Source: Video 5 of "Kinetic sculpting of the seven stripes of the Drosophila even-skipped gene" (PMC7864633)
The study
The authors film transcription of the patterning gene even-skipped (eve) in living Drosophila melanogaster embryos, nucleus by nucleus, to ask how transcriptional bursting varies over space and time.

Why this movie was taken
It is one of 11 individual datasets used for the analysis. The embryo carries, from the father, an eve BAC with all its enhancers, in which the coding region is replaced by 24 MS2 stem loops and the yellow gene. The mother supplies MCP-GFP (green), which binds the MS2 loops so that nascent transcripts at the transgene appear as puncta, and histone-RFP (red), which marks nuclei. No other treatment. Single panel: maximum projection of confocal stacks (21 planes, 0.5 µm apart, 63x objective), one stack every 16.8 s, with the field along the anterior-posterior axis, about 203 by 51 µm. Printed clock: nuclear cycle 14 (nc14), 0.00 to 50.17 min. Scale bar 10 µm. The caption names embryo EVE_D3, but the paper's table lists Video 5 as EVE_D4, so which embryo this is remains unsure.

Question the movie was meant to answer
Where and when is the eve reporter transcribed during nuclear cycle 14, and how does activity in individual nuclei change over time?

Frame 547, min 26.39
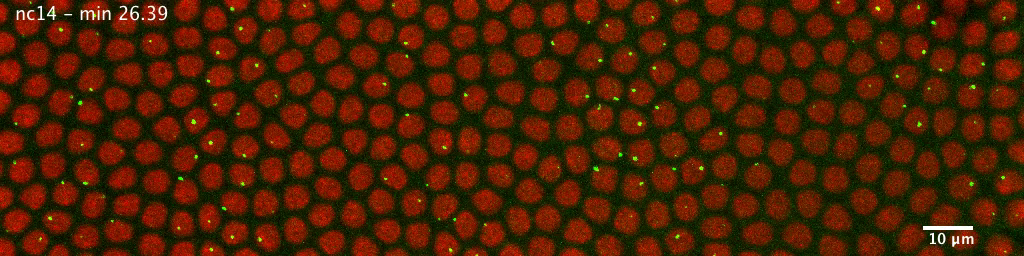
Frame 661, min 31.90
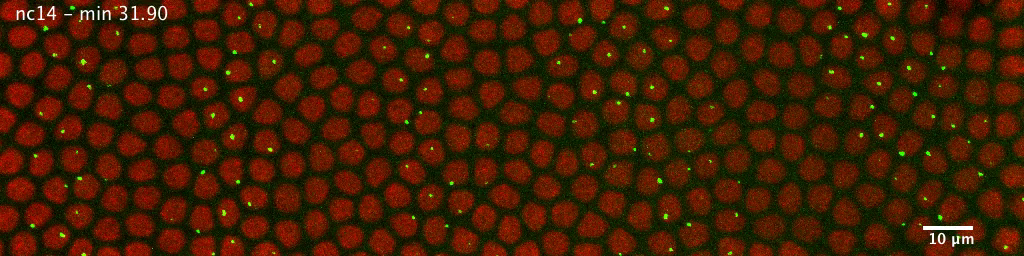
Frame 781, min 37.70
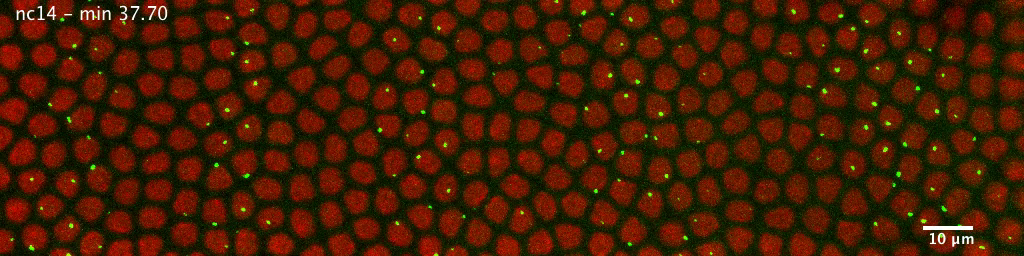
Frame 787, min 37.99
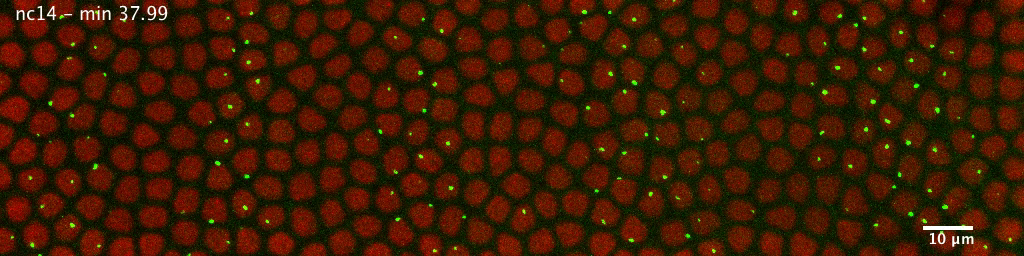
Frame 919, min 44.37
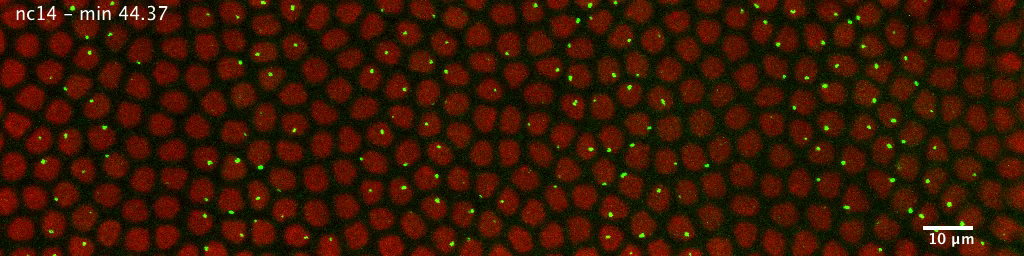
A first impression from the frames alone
The sparser-end stripe travels toward the middle by handing transcription from nucleus to nucleus. Frames: the active zone starts against the edge of the field and ends more than 10 µm nearer the middle, leaving silent nuclei behind it, while the notes record little net nuclear movement there. New starts lie on the inner side and losses on the outer side. Knowledge: expression borders are known to shift anteriorly in nc14. Inference: the zone permissive for firing moves across nuclei, so each nucleus has a limited window of transcription. The clipped field edge may exaggerate the early position.

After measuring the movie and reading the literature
Stripe 7 moves by swapping active nuclei
In this fly embryo the rearmost stripe of eve activity moves about 10 micrometres toward the head relative to its nearly still nuclei, as nuclei switch on at its front edge and off at its back edge, which the source paper itself reports.

No test of cause could be run: no regulator is imaged, and nothing in this movie can show one nucleus 'handing' transcription to another. What can be tested is whether the stripe moves over its nuclei, and it does.

I removed repeated frames, tracked 268 nuclei from min 26 to min 50 and assigned green spots to them. Steps were far smaller than nuclear spacing, so swapped tracks are unlikely. From min 32-36 to the end, the centre of stripe 7 moved 10.9 um toward the middle in the image and 10.0 um relative to its nuclei (95% interval 6.8-13.5), which themselves moved 1.0 um. Starting at min 26-30 gives 16 um, but the band is then clipped by the field edge.

The edge does not create the effect. In the 7 of 8 image rows that already had a silent nucleus behind the stripe, the shift is still 10.1 um, with 14 of 14 gains on the inner side and 11 of 12 losses on the outer side. Over all 73 nuclei the counts are 17 of 18 and 13 of 13. Silenced nuclei stay visible in red while retained spots brighten, against bleaching or focus loss; two of the thirteen were only partly silenced.

Three of three further stripe-7 embryos agree, with 9.7, 10.1 and 4.7 um. Video 8 is weakest: only 6 of 9 gains are inner in the edge-free count, and nuclear drift supplies about 40% of its movement. Video 10 was no clean negative, because two anterior stripes that look still also shift relative to nuclei. In the main movie stripes 3 and 4 scarcely shift.

The explanation best supported is expression flow: the zone permissive for bursting moves across nuclei. That shifting repressors drive it is inferred. A limited window for every nucleus is not established: 7 of 59 active nuclei show both onset and offset, 3 of them with at least five minutes on; most show one transition before recording stops.

The source paper says all this. Its abstract attributes stripe movement to exchange of bursting nuclei between flanks; the text calls it treadmilling and gives about 1% against 5% of embryo length for nuclei and stripe; Figure 7C-D and Figure 7 supplement 1 plot it, the latter for all eleven embryos. Keranen et al. had separated the two flows in 2006. Nothing in the finding is left as new. As a by-product, this movie matches the EVE_D4 animation, so the EVE_D3 caption is probably a slip.

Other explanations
1) Nuclei carry the band. Against: stripe-7 nuclei moved +0.3 to -1.0 um. For: in Videos 6-8 they add -2.7 to -4.3 um, so it contributes there, and in Video 8 it is about 40% of the shift (-3.1 of -7.8). For this embryo as main cause: 2%. 2) Clipped field edge. For: the early band touches the edge, and -16 um falls to -10 um once it is inside. Against: edge-free rows still give -10.1 um. As sole cause 2%; as inflation of the -16 um figure 50%. 3) Bleaching, focus or curvature. Against: lost nuclei keep red, retained spots brighten in the same frames, gains on the inner side unexplained. 2%. A spot leaving the 21-plane stack inside a visible nucleus cannot be excluded for single nuclei. 4) Widening only, without loss: against, 13 losses on the outer side. Below 1%. 5) Eve/Ftz cross-repression rather than gap repressors as driver (paper citing Lim et al. 2018): cannot be told apart here.

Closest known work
Nearest: PMC7864633 (source paper, opened): same embryo, same observation, same explanation; nothing of the finding is left as new. PMC1794437 (Keranen et al. 2006, passages opened): separates nuclear flow from expression flow for eve and gap genes; the two reinforce in the posterior and oppose elsewhere; differs in comparing pattern positions of different embryos with modelled nuclear motion. PMC5633203 (Clark 2017, passages opened): eve stripes shift across nuclei with gap domains, so each nucleus sees a time sequence of Eve; theory and fixed embryos. PMC11513125 (optogenetic Knirps, passages opened): rising Knirps gives an abrupt switch to lasting quiescence in single cells; the passages read do not treat stripe movement. PMC10373528 (ftz enhancers, passages opened): single nuclei at ftz stripe borders; another gene. PMC2646127 (gap domain shifts): search listing only, not opened. Lim et al. 2018: known only through the source paper, not found in the open search.

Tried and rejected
Tests that could have removed the effect and did not: field edge (top half, and edge-free rows), nuclear drift, bleaching and focus, spot threshold, stripe tilt, tracking errors. Results against my reading: Video 10 was meant as a still contrast but two of its three measured stripes shift relative to nuclei, so no clean negative case was found; Video 8 has the smallest shift and only 6/9 inner gains in the edge-free count; stripes 3 and 4 of the main movie scarcely shift; few nuclei show a complete window. Could not be run: regulator imaging, any test of nucleus-to-nucleus handing, and firing windows beyond min 50. Scripts that crashed were rerun (checks then 19; 26 then 35).

